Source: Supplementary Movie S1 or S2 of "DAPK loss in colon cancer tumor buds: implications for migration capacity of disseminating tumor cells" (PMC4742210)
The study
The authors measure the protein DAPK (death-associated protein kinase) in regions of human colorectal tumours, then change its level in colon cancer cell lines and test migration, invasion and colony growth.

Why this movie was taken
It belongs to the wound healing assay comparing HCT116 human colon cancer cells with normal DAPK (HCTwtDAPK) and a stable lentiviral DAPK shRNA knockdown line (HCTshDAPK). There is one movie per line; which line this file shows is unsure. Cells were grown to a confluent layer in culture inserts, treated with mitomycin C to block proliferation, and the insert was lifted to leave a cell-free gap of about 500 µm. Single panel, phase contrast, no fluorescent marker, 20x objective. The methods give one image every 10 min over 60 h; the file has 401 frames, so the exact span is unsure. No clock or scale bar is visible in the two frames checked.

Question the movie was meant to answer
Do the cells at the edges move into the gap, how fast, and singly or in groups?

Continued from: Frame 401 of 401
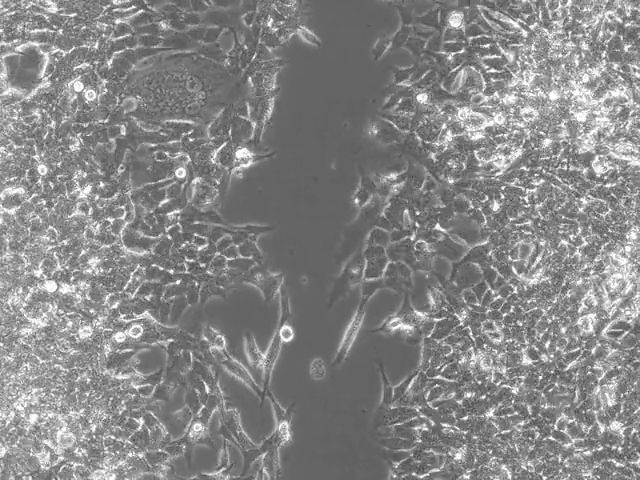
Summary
HCT116 cells close the gap as two coupled sheets: edge cells spread thin lamellae and crawl, while cell-cell contacts draw followers along. At frame 1 both edges are straight. By frame 51 (about 7.5-8.5 h) the crowded sheet, which started first, and the flatter sheet have narrowed the gap from about 500 to 415 µm. By frame 96 (about 14-16 h) it is about 320-325 µm, and small leader groups shape both fronts.

Closure then slows, reaching about 185-190 µm at frame 227 (34-38 h), 150 µm at frame 319 (48-53 h) and just under 120 µm at frame 401 (60-67 h). The combined rate of both edges falls from roughly 12 to 6-7 to 2-3 µm/h across frames 1-96, 96-227 and 227-401. Later, openings appear behind the leaders. Some shrink as cells spread into them, but others widen or join the gap, so internal failure increasingly offsets advance. Lost cohesion, mitomycin C damage or reduced crowding could each contribute to the slowing.

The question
Partly answered. The edges clearly move in (frames 1, 51, 96, 227): about 380 µm of closure in 60-67 h, averaging near 3 µm/h per edge, without full closure. Movement is mainly collective, with multicellular leading groups (frames 80-161). One spindle cell released abruptly at frame 193, stayed almost in place, touched its sheet again by about frame 285 and rounded up near frame 357. The anchor-shaped cell loosened near frame 319 and rejoined by frame 346. Single cells therefore loosen without sustained solitary migration. Exact speed is limited by the uncertain frame interval and the nominal gap width.

The companion movie keeps pace at first (both retain about 85% of the cell-free area at frame 51), then closes further. At frame 200 its main gap is about 29% of its starting area against 41% here. Its fronts meet in places by about frame 299, leaving separate holes, while here one continuous gap of about 23% remains at frame 401. The two wells therefore differ, but neither file names its line and each is one field, so the difference cannot be assigned to DAPK. Its direction cannot be assumed either: DAPK1 was reported to promote migration in gastric cancer cells [PMC9598723], while in thyroid cancer cells overexpression reduced invasion and knockdown did the opposite [PMC8616132].

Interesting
1. *Openings behind leaders.* Traction may exceed junction or substrate adhesion strength, and DAPK could plausibly tune this balance through myosin. Openings are clear (frames 227, 319, 401) and some are probably tears, but very thin cells can look alike; the cause is a guess. Similar openings appear in the companion movie, so they are not peculiar to one line. Test: membrane and E-cadherin reporters, traction microscopy, and mild myosin inhibition in both lines.

2. *Reversible rounding.* Many cells round despite mitomycin C; some flatten again, a few after appearing as pairs or uneven lobes. This suggests residual or failed division, or temporary loss of grip. Rounding can also break the sheet: one leader's tether went slack as it became a doublet (frame 276), and an arm parted as its cell rounded (frames 378-379). Recovery is well supported; division is not. Test: H2B and caspase reporters, with and without mitomycin C.

3. *A giant cell carried along.* It persists throughout, its granular body moving roughly 140 µm gapward by frame 401, nearly all of it before frame 320, often after its clear region spreads. It may be polyploid or vacuolated and pulled by neighbours; the movement is clear, the mechanism uncertain. Test: DNA and lysosome dyes, then laser cutting of its contacts.

